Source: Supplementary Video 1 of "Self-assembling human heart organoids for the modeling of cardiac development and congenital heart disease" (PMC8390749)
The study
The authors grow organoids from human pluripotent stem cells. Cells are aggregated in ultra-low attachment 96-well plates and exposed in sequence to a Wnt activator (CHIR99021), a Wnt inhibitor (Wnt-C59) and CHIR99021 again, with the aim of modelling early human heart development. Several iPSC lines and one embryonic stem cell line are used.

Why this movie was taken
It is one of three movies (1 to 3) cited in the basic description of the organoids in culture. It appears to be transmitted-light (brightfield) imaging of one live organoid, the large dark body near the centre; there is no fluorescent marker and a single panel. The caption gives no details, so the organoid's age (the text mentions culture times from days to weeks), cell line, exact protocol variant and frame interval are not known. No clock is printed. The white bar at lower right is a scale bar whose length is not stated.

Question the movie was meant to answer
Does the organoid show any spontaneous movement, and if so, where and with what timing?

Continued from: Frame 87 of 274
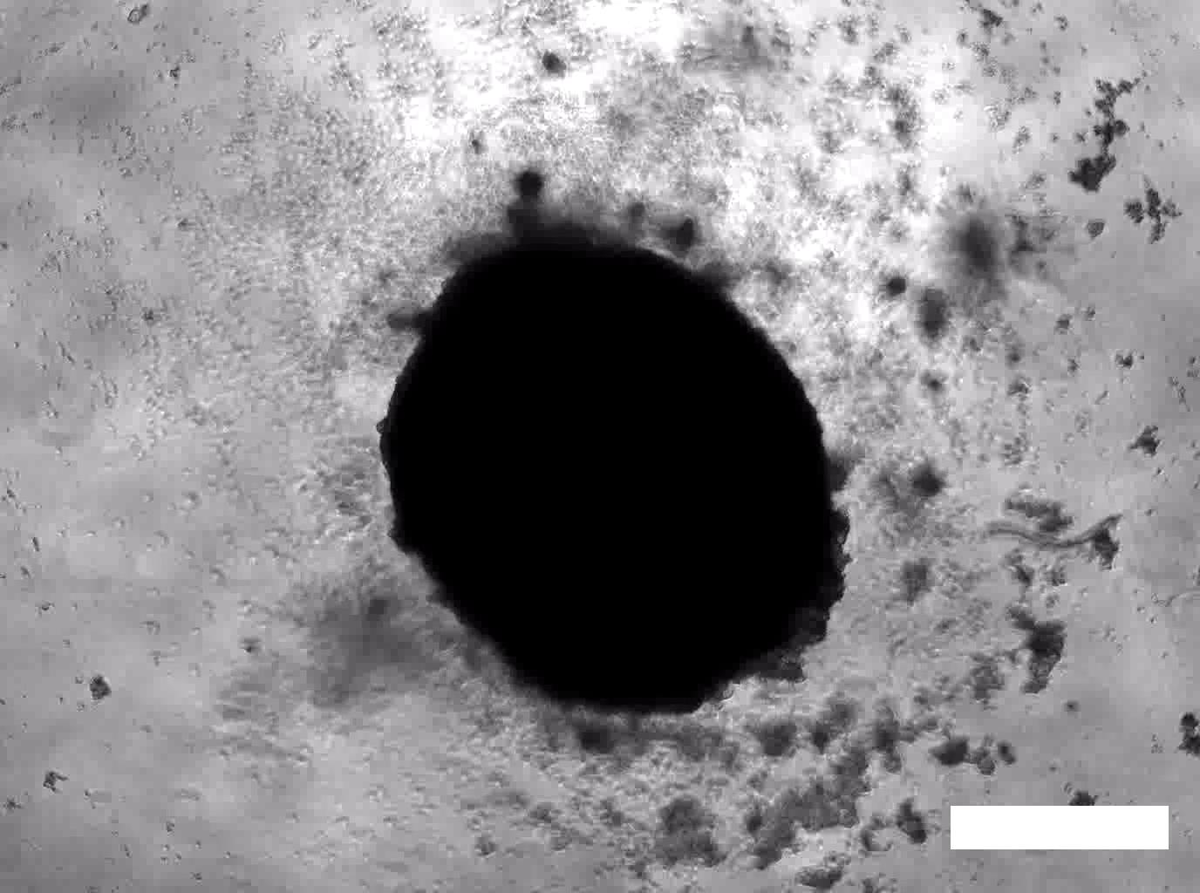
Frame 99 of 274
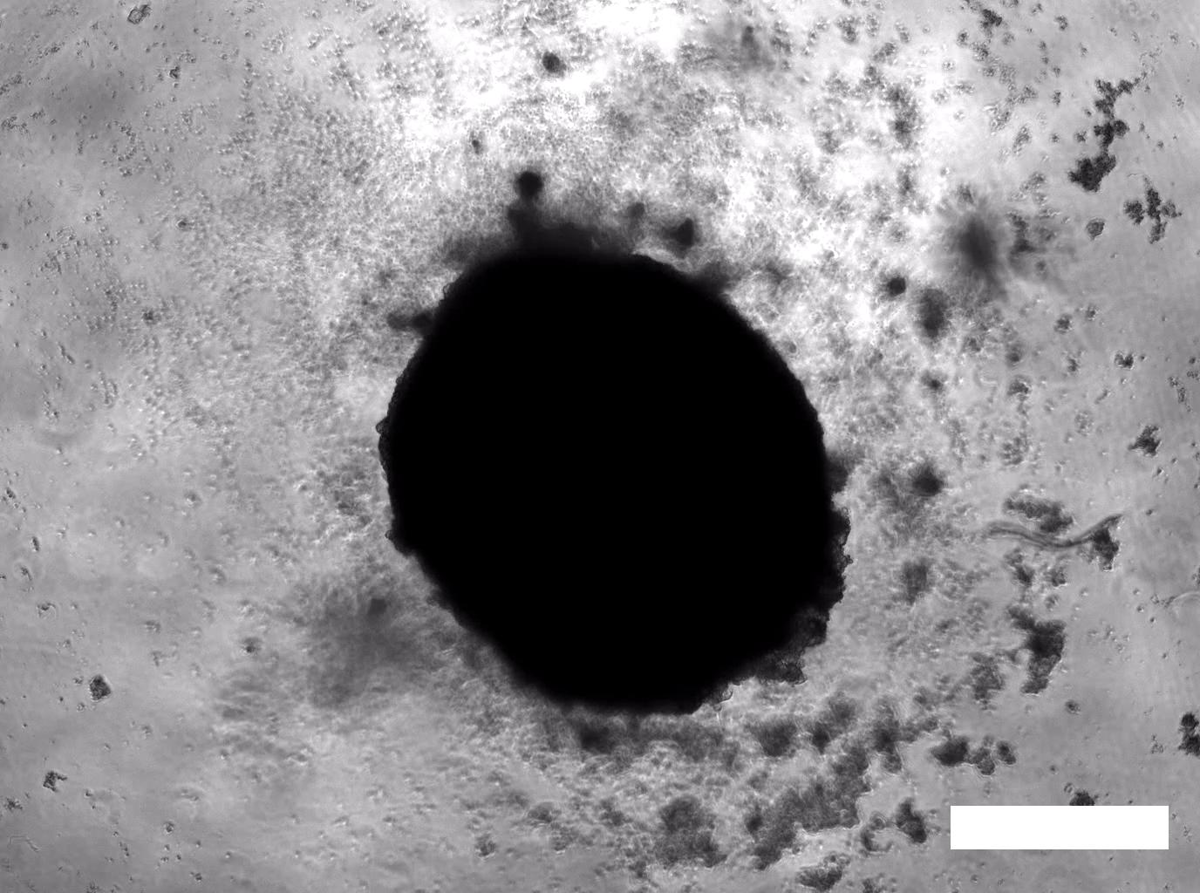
The organoid contracts a fourth time, in the same order as before. The lower pole beside the ragged flank draws in slightly at frames 94 to 95, and the side flank above it pulls in at 96 to 97. The upper shoulder and margin retract from frame 97 and are deepest at 98 to 99, reopening the gap at the shoulder just as the side flank returns. The opposite flank and side bump move outward, while the loose material does not follow. The picture sharpens at frame 99, after the pull has begun.

The three intervals are now about 25 to 26 frames, which favours a regular spontaneous rhythm. Pacemaker-like cardiomyocytes probably reach threshold at similar intervals, and coupled neighbours then release calcium and shorten. The repeated sequence, with one flank already recovering while the upper margin is at its deepest, cannot be one rigid sideways shift of the whole body. It suggests shortening that sweeps through the tissue, although rocking on the floor of the well could add to it.

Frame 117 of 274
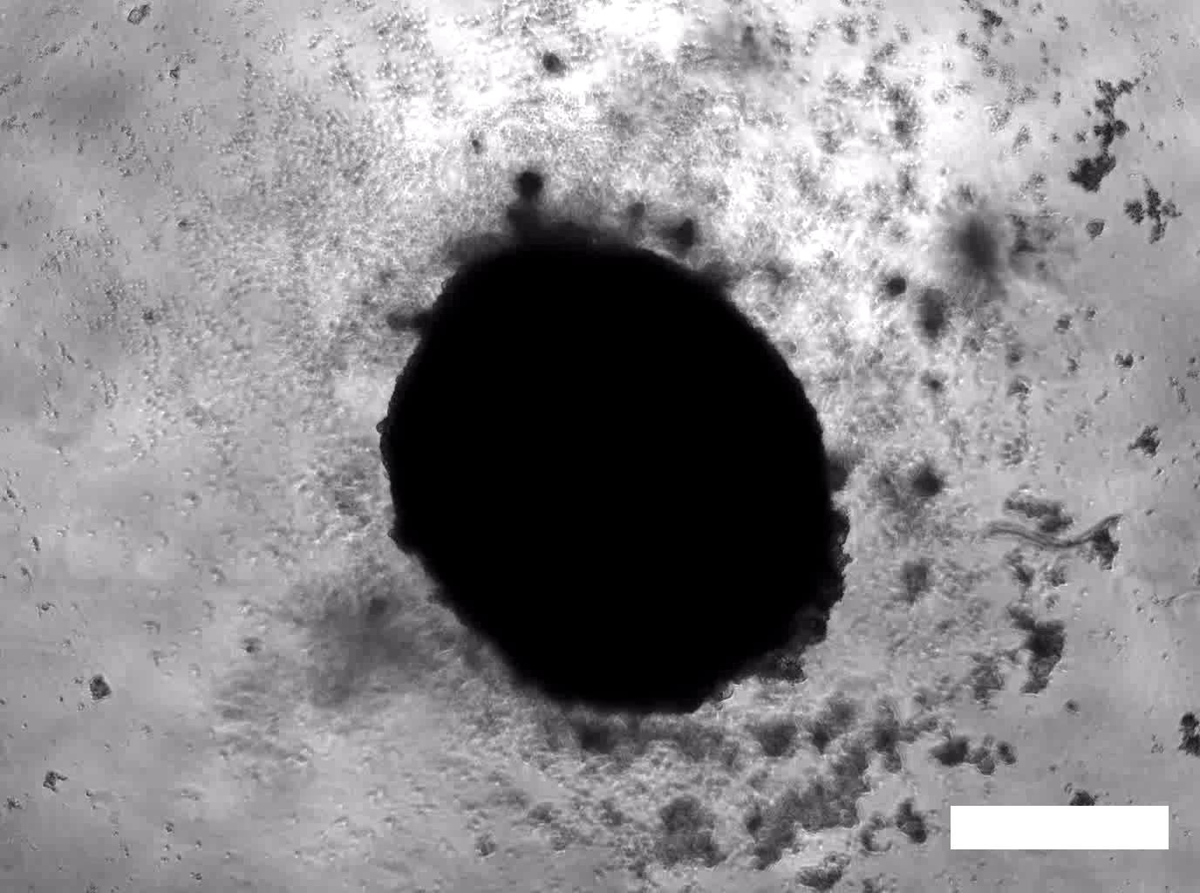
The organoid relaxes from its fourth contraction and then rests. Its upper margin and shoulder, fully retracted at frame 99, have moved most of the way back by frame 102. The gap beside the shoulder is almost closed by about frame 105, and the edge then holds still to frame 117. The opposite flank and side bump, which were pushed outward during the pull, settle back over the same frames, so the whole body recovers its shape and position.

This completes another contraction-relaxation cycle, with the margin returning to about the same resting outline. Full recovery suggests that calcium is cleared well enough between beats for the muscle to let go, with no sign of lasting shortening, although calcium itself is not seen. From the first dip to near-complete recovery the movement takes roughly 10 frames, leaving more than half of each cycle quiet. No extra beat is evident in the pause. If the rhythm holds, the upper margin should next pull in near frames 121 to 124.

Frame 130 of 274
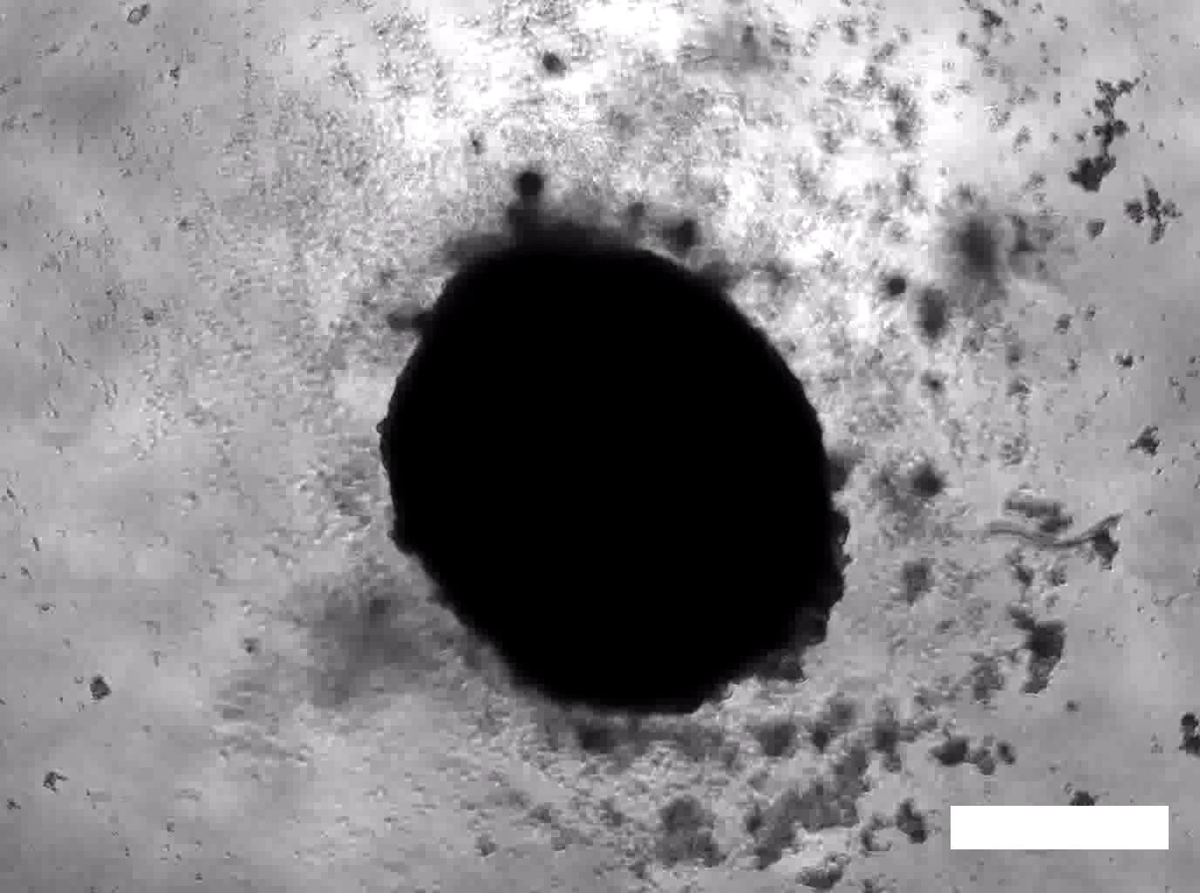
The organoid contracts a fifth time, at the predicted moment and to its usual depth. The lower pole beside the ragged flank dips at frame 120, the side flank above it pulls in at 121 to 123, and the upper margin and shoulder follow from frame 122, deepest at about 124. The opposite flank and side bump again move outward and loose clumps stay in place. The upper margin is more than halfway back by frame 127 and close to rest by frame 130, though softer image quality blurs the last part of the return.

This makes a fourth interval of about 25 frames, which supports a steady spontaneous rhythm, with no extra beat before it. Regular spacing probably reflects pacemaker-like cardiomyocytes that reach threshold after similar delays and recruit the same coupled muscle. The repeated order, from the ragged end to the far upper side, suggests a constant route of activation as well. The edge reports when tissue moves, not when it is excited, so the starting site remains a guess.

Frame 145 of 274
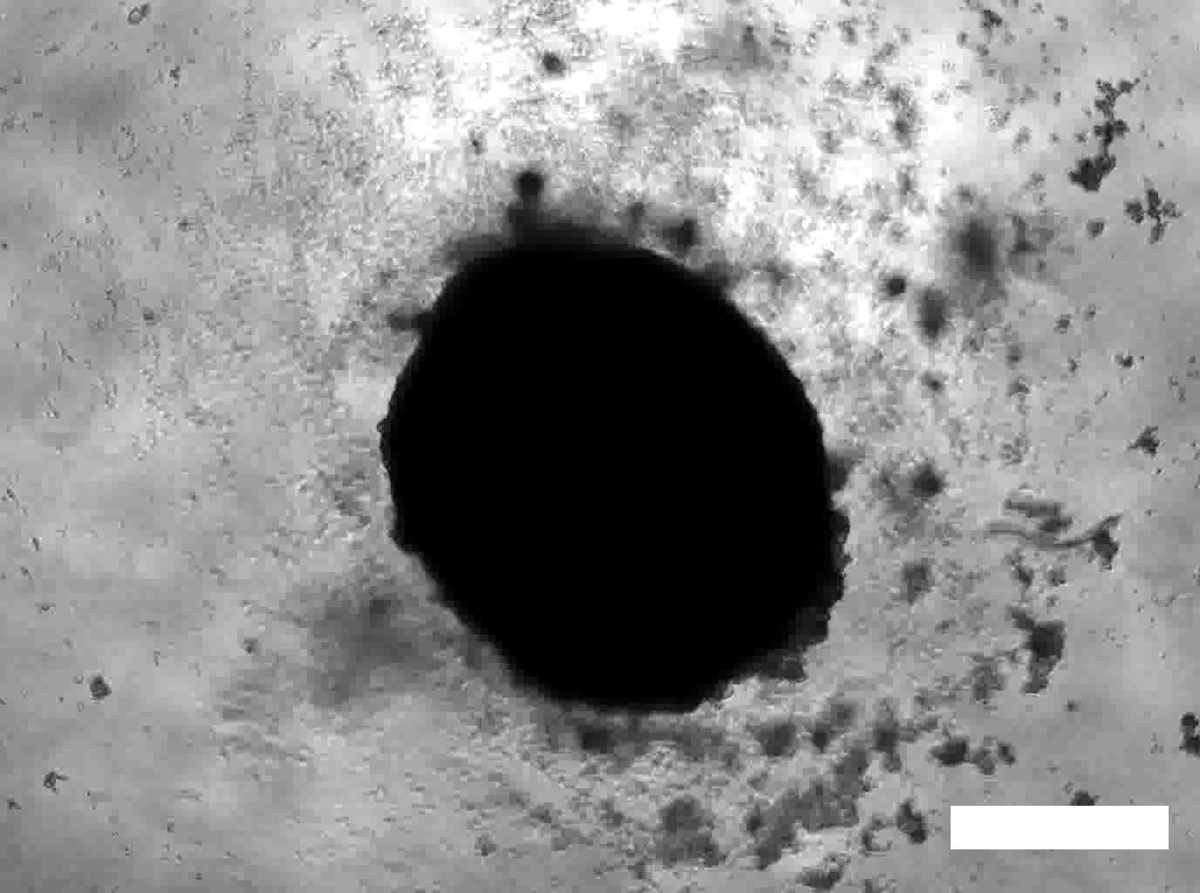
The organoid rests after its fifth contraction. Any last outward settling of the upper margin at frames 130 to 131 is very small, and the margin then holds still to frame 145. The side flank, side bump, ragged flank and surrounding clumps are also quiet for most of the interval. At frames 144 to 145 the lower pole beside the ragged flank draws in slightly, which is how earlier beats began, so the sixth contraction is probably starting there.

The return to the resting outline shows that the fifth movement was a beat rather than a lasting shift in shape or position. No extra pull interrupts the pause, so the muscle shows no sign of an early second firing. Its cardiomyocytes have probably restored low cytosolic calcium and regained excitability, while pacemaker-like cells depolarise toward threshold, though neither can be seen without a reporter. With intervals of about 25 to 26 frames, the upper margin should pull in near frames 147 to 149.

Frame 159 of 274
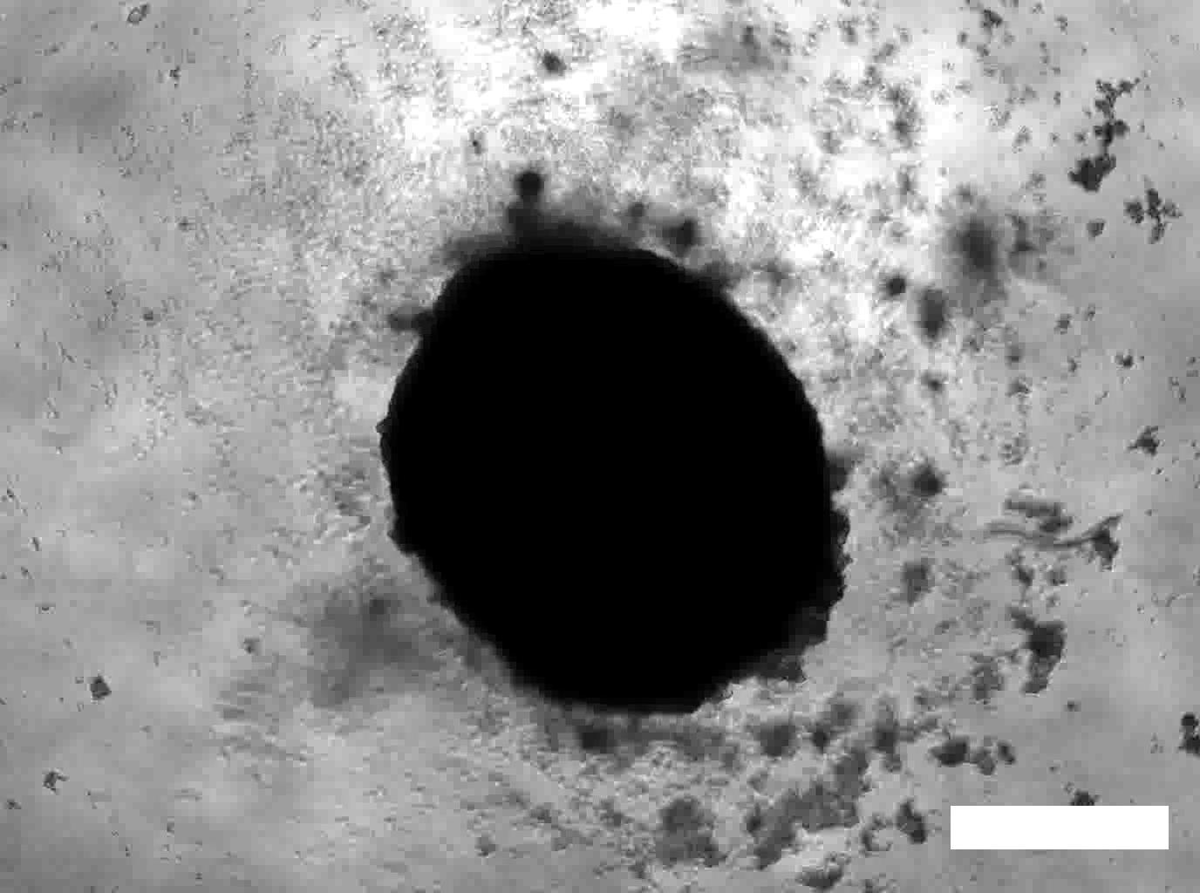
The organoid contracts a sixth time, within the predicted window. The side flank above the ragged flank is already fully drawn in at frame 147 while the upper margin still rests. The upper margin follows from frame 148 and is deepest at 150 to 151, with the gap reopened along the upper shoulder. The opposite flank and side bump are pushed outward, and the loose clumps barely move. The margin is more than halfway back by frame 153 and nearly at rest by about 155; what remains at frame 159 is within the variation of the picture.

The onset gives a fifth interval of about 25 to 26 frames, making a regular spontaneous rhythm much more likely than chance twitches. The pull takes two to three frames and most of the return three to five, so relaxation looks modestly slower than shortening. Calcium removal probably contributes: human iPSC-derived cardiomyocytes refill working internal stores through SERCA [PMC3069979]. Passive recoil of the surrounding tissue could also shape the return.

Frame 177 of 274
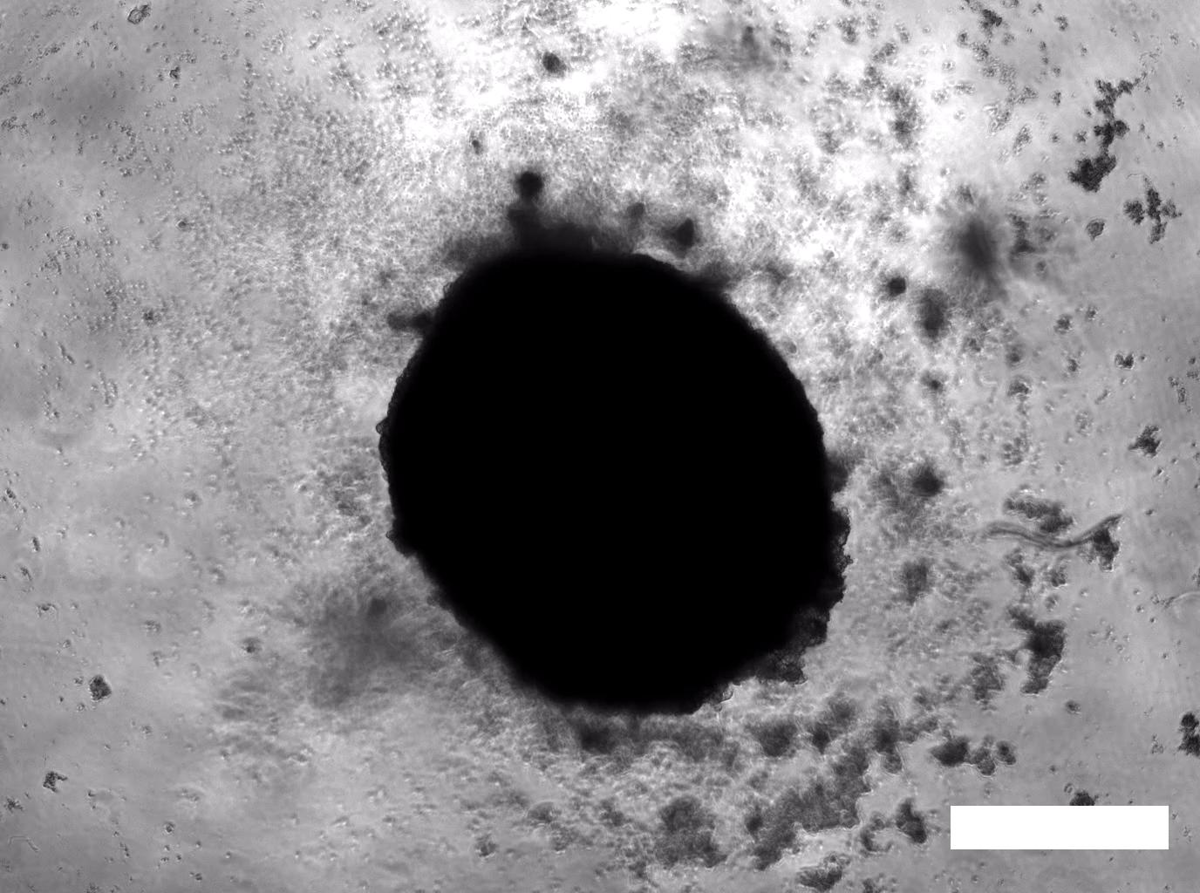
The organoid rests after its sixth contraction and then contracts a seventh time. Its upper margin holds still through frame 172. The lower pole beside the ragged flank dips at frames 170 to 171, the side flank above it pulls in from 172 to 174, and the upper margin retracts from 173, deepest at 175 to 176 with the shoulder gap reopened. By frame 177 it has begun to ease back. The opposite flank and side bump move outward again, while loose material stays in place.

This onset gives a sixth interval of about 25 frames, with no missed or extra beat seen. Such a steady period and fixed sequence suggest one dominant pacemaker-like group of cardiomyocytes capturing the moving muscle on each cycle; competing, poorly coupled groups would more likely make the timing or the order wander. In other human stem-cell-derived cardiomyocytes, coupled membrane and calcium clocks set this pace [PMC13466060], but this unlabelled movie cannot separate them or prove where excitation starts.

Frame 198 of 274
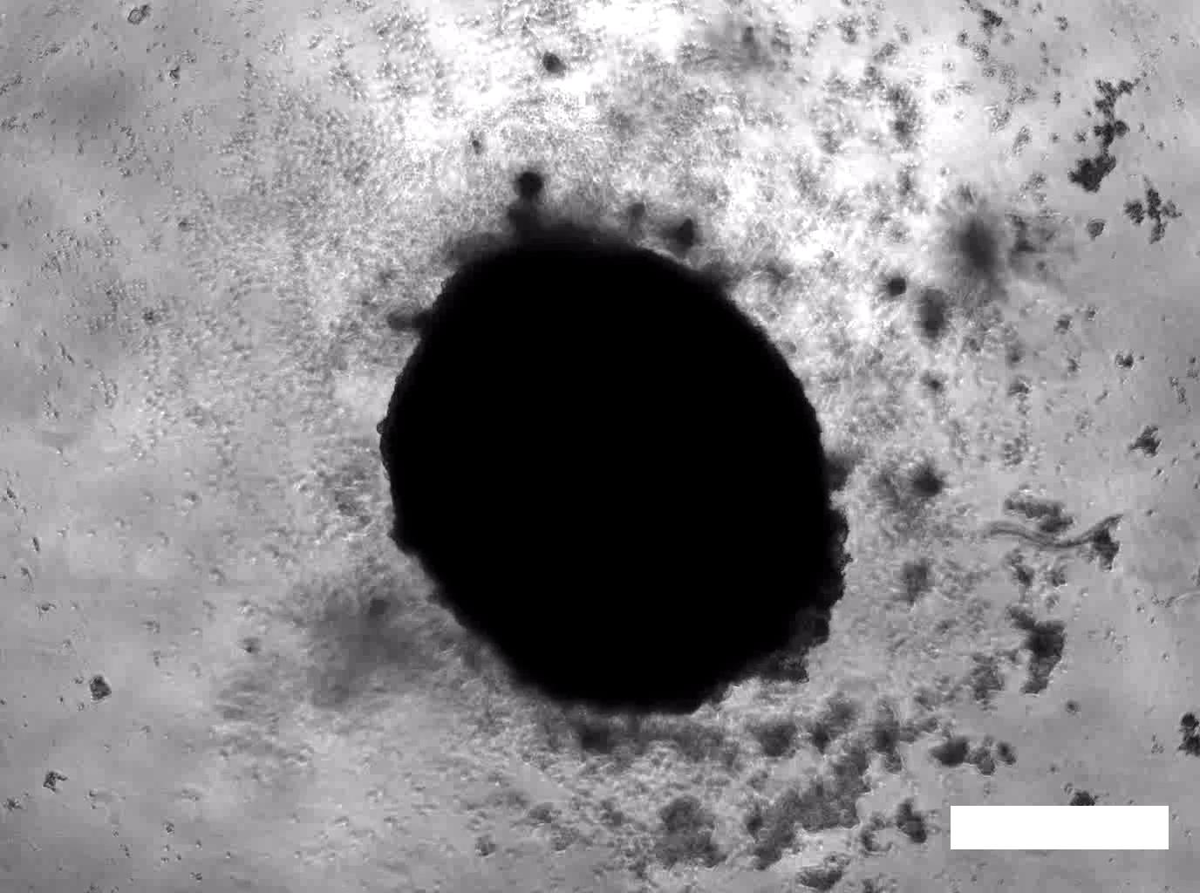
The organoid relaxes from its seventh contraction, rests, and begins an eighth. Its upper margin, still well drawn in at frame 177, is halfway back at 178, has recovered nearly all of the distance by 181 and closes the gap along the upper shoulder. The opposite flank settles back with it. The margin then rests until the lower pole beside the ragged flank dips inward at frames 196 to 197, and the side flank above it starts to pull in at frame 198. The upper margin has not yet moved.

The return again starts fast and leaves only a small remainder, so the whole movement still fits within about 10 to 12 frames and more than half of the cycle is still. The new beat starts on time and in the usual place. The repeated return to the same outline shows no progressive shortening, so the cardiomyocytes are probably restoring low calcium well enough, with enough ATP to release their cross-bridges, before each new excitation.

